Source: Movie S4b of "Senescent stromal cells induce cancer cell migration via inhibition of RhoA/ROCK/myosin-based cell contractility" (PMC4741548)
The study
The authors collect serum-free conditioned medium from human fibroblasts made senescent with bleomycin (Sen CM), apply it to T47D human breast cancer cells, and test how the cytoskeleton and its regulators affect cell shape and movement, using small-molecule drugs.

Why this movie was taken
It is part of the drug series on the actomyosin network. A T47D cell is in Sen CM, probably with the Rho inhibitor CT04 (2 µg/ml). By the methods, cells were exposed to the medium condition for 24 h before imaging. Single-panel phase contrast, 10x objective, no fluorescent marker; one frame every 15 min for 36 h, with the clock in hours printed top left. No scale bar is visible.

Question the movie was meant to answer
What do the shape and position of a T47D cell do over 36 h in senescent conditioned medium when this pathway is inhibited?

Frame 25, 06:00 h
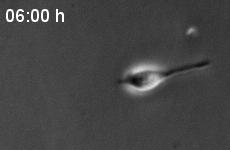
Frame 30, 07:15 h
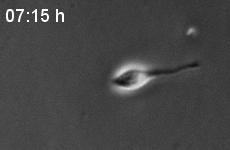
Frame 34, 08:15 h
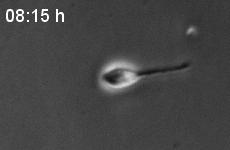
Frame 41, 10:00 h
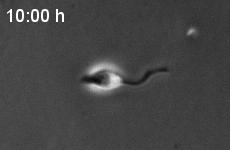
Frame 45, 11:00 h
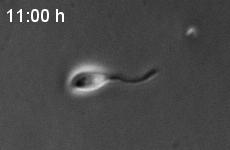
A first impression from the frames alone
The cell seems to keep a preferred end-to-end span, overshoots it before each slip and returns to it, even after it stops migrating. Seen, by rough reading of the contact sheets: front tip and tail tip stay almost the same distance apart from about 06:00 to 11:00, although tail shape, front shape and body length all change. The span then grows to roughly a quarter longer by 16:15, returns close to the early value by 19:30, rises slightly by 22:30-23:30, and falls back after the 24:00 slip. It stays near that value to 36:00 with both tips held. Inference: the cell may regulate its total length (membrane tension, microtubule length or an elastic rest length), and the slips may be returns to that length rather than failed steps. The notes treat tail length and body position separately and do not report this shared value. Chance agreement in one cell is possible.

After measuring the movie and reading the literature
Cell's end-to-end length returns after one stretch
One drug-treated breast cancer cell stretched by about a quarter while crawling and then shortened to near its earlier length when its front stalled and its tail caught up, but this happened clearly only once, in one cell, and does not show that the cell defends a preferred length.

What speaks against the claim comes first. A preferred length needs the span to be pulled back while the cell moves, and to recur in other cells. While this cell moves, the pull-back is not detectable, and 0 of 4 other movies measured keep a span. Tests in many CT04 cells, or with tension or microtubule perturbation, cannot be run here.

The observation itself holds, in 1 cell of 1. A T47D cell crawls leftward with a long rear tail, then stops with a process at each end. Its span averaged 87 px at 06:00-11:00 h, rose to 111 px at 16:30 h (+27%), was 86-87 px by 19:00-19:30 h, and stayed at 90 px (SD 0.9) from 28:00 to 36:00 h. There is 1 clear stretch-and-return; a second, at 23:30 h, is close to the uncertainty of the front tip under the phase halo.

The two tips account for the curve. From 14 to 16.5 h the front advances at 8 px/h and the rear at 2.4. The front then stalls and the rear follows at 6.8 px/h. The 'slip' at 17:00 h is the body pulling back from a front process whose tip stays nearly in place. After about 26 h neither tip moves, so the long constant span is one arrested state, not repeated returns.

Over 3-24 h, mean reversion does not beat a random walk (p=0.18 at 1 h steps, 0.11 at 2 h), and span is not clearly narrower than independently moving tips give (p=0.13, 0.06). Significance comes with the pinned hours. Power is 80% for recovery in 1 h but 40% at 2 h, so slow regulation is not excluded.

Simple mechanical coupling is not shown either. The front's slowing at long span (r=-0.40) is what shuffled tips give (-0.31; p=0.31), the rear does not speed up when the cell is long (p=0.66), and tip speeds co-vary mostly through shared slowing.

In other movies FM+CT04 roughly doubles its extent after 17 h; Y27632 and blebbistatin cells lengthen and branch. The Sen CM cell varies by geodesic length, though its Feret CV (0.10) is like the main cell's (0.12).

The paper cites this movie for 'caged' motion, which covers the late phase, and plots centroid MSD, not span. Microtubule-based length homeostasis is published for spreading cells, and stretch-and-catch-up with elastic linkage for lane migration.

Verdict: one real stretch and return; regulation not supported, cause untested. Unequal tip progress followed by arrest is likeliest (about 70%).

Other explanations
1. A true preferred length (microtubule length control or elastic rest length), about 12%. For: return to within about 3% after a +27% stretch; microtubule-dependent length homeostasis, insensitive to blebbistatin, is published in HeLa cells (PMC2982804). Against: 1 clear event in 1 cell; tests not significant while moving; rear does not respond to stretch; 0 of 4 other movies keep a span.
2. Chance agreement of a drifting length, about 15%. For: random walk and independent-tip nulls not rejected over 3-24 h. Against: near-equal values before and after, and low power. It overlaps the leading reading, differing only in denying any front-rear link.
3. Pinned tips make span constant after 26 h: shown for that phase (tip speeds about 0); it removes the late hours as independent evidence.
4. Tracking or halo artefact, about 3% for the 16:30 h peak (24 px against about 5 px uncertainty), quite possible for the 23:30 h bump.
5. Membrane-tension regulation: no tension signal in the movie, untestable.

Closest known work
Nearest: PMC2982804 (Picone 2010, opened at passages): HeLa and S2R+ cells spread to a steady length independent of width, volume and cortical actin, set by dynamic microtubules, unchanged in blebbistatin. Same: possible intrinsic length with contractility inhibited. Differs: spreading populations of hundreds of cells. Left as new: one stretch-and-return in one migrating T47D cell, without proof of regulation.
PMC11062138 (review of 1D migration, opened at passages): models link front and rear by an elastic spring, give length oscillations, stick-slip and steady spread states, and call front-back interaction rather weak. Same: stretch, stall, catch-up, spread state. Differs: fibronectin lanes.
PMC6863396, PMC4900667, PMC4848558 and PMC4079688: search listings only, not opened.

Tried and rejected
First tip track with a high threshold lost the thin front process (frames 69-110); a lower threshold fixed it but jumped to shadows outside the halo at frames 83-97, checked by eye and replaced. With the uncorrected track 6-36 h mean reversion gave p=0.024 (1 h steps); corrected, p=0.082, so it was fragile. My first draft read the front's slowing at long span (r=-0.40 to -0.58) as suggestive of load; the shuffled-tip null gives -0.31 by itself (p=0.31), so that was withdrawn. Positive control: simulated mean-reverting length is detected in 97% (tau 0.5 h), 80% (1 h), 40% (2 h), 22% (4 h); random walk 6%. Automatic geodesic length is noisy in branched cells, leaks into a neighbour late in S4c and changes cell late in S4d, so only large trends are used. Arc length is about 1-7 px above the chord where tips are right.

